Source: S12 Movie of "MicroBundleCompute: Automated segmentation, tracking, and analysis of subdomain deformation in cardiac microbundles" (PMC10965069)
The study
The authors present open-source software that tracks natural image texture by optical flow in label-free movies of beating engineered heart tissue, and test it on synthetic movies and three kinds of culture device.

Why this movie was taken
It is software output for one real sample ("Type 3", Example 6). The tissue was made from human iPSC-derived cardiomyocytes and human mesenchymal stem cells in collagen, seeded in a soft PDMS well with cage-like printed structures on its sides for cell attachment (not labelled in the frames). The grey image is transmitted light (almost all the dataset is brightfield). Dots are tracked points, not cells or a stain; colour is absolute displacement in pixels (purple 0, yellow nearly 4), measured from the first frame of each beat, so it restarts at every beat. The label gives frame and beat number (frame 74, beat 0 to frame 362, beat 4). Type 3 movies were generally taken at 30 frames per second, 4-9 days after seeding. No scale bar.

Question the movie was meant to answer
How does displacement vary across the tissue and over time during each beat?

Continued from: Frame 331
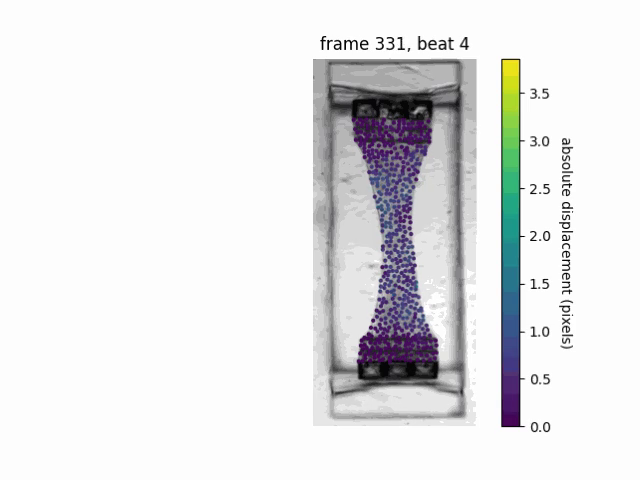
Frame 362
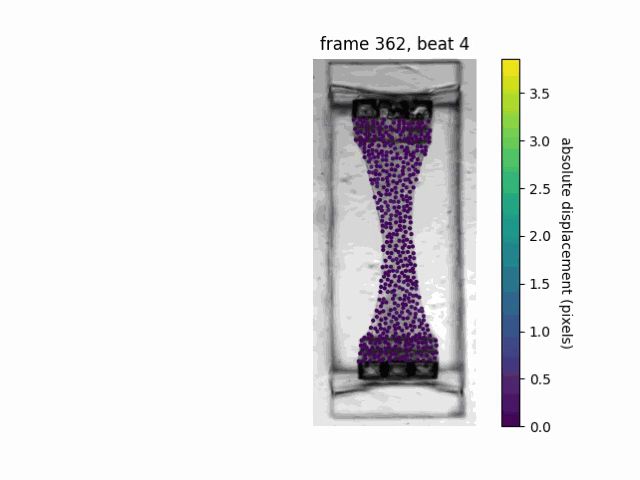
The tissue completes its fifth contraction and recovers its starting length again. By frame 336, about 0.17 s after clear onset, the flank above the waist slightly exceeds 3 pixels and the opposite flank reaches about 2 to 2.5. Tissue gripped at the upper anchor shifts by about 0.3 pixel and at the lower by nearly as much, so both supports yield only slightly.

Both flanks then fade in place: the upper patch falls to about 1.8 to 2.6 pixels at 341 and about 1.1 at 346, presumably as calcium is cleared and the matrix recoils. Relaxation then almost stalls from 346 to about 351 (roughly 0.17 s), at about a third of peak displacement, before completing. This repeats the hold of beat 0 at nearly the same level, while beats 1 to 3 passed it smoothly. A second small calcium release or stalled calcium removal in occasional beats could cause it, and so could uneven frame timing; motion alone cannot decide.

The patch still holds up to about 1 pixel at 352 because of this hold, and nearly all points reach zero by 357 and stay there at 362. Across five beats, a repeatable regional pattern and nearly complete elastic recovery suggest stable differences in force, stiffness or attachment, but displacement alone cannot separate them.

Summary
Human iPSC-derived cardiomyocytes shorten this strip against collagen, stromal cells and held ends. Each beat presumably follows a calcium rise that lets myosin pull; calcium clearance and elastic recoil then restore length. Neither calcium nor voltage was imaged.

Over frames 74 to 362 (about 9.6 s at 30 frames per second), the tissue contracts five times, with clear onsets near frames 98, 160, 216, 273 to 274 and 331. Intervals are about 62, 56, 57 and 57 frames, averaging 1.9 s, or 31 beats per minute. Shortening nears its peak in about 0.17 s and holds briefly. It is nearly gone about 0.6 to 0.7 s after onset in beats 1 to 3, but only after about 0.8 s in beats 0 and 4, where relaxation almost stalls for 0.13 to 0.17 s at about a third of peak. The tissue then rests for about 1.25 to 1.3 s.

Displacement returns close to zero within each beat, before the reference restarts, so recovery looks elastic. A remainder of about 0.1 pixel could be tracking error or slow recovery. Similar peaks suggest that excitability and calcium stores recovered between beats.

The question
The movie answers this clearly for displacement size, but only partly for mechanics. Motion is uneven: the flank above the waist reaches slightly above 3 pixels, the opposite flank from mid-waist into the lower flare about 2 to 2.5, muscle across from the upper patch less, and tissue at the anchors about 0.2 to 0.3, nearly equal at both ends. This pattern grows and fades largely in place in all five beats. Frames 98 to 105, 160 to 167, 216 to 222, 273 to 281 and 331 to 336 show the rise and peak; 106 to 124, 168 to 182 and 341 to 357 show relaxation.

Direction, strain and force are not shown here. In the companion strain movie of the same tissue, both flares shorten lengthwise at peak, the upper by about 2% and the lower by about 3%, while the segments above and at the waist lengthen by about 3%. The upper flank patch moves toward the upper anchor, and the opposite flank below the waist moves inward and toward the lower anchor. The most displaced flank is therefore in muscle being stretched, not in the strongest shortening.

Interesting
1. The middle of the strip lengthens while the flares shorten, with a diagonal pattern that recurs from five references. I am confident of the pattern, not its cause: fewer or weaker cardiomyocytes or poorer alignment in the middle could let the flares win, and the narrow waist also carries higher stress for the same force. In engineered heart tissue with an injured centre, the wound likewise stretches as its neighbours contract (PMC11888419). Staining for sarcomeres and collagen in this tissue, matched to the strain map, would test it.

2. Relaxation stalls in beats 0 and 4 but not in beats 1 to 3, and the diagonal pattern keeps its shape during the stall. It could be a second small calcium release or slowed calcium removal, or unevenly timed or repeated frames. I am confident of the stall in the record, not of its origin. Camera timestamps, then calcium imaging alongside motion, would separate these.

3. The first interval is about 10% longer than the later ones, but the rest from relaxation to next onset is almost constant at 37 to 39 frames. The added time matches the stall in beat 0, so the longer interval is weak evidence for variable spontaneous firing. If the stall is real, it would suggest that the next beat is timed from the end of the last. Confidence is low with four intervals, and pacing is not stated. Longer recordings with and without pacing would test it.

4. Parts of the upper flare and a patch below the waist move slightly early at frames 97 and 330, but not at 215, and frames 159 to 160 skip that stage. The lead is under a frame and its location differs between beats, so confidence is very low. Faster imaging of voltage or calcium alongside motion would be needed.

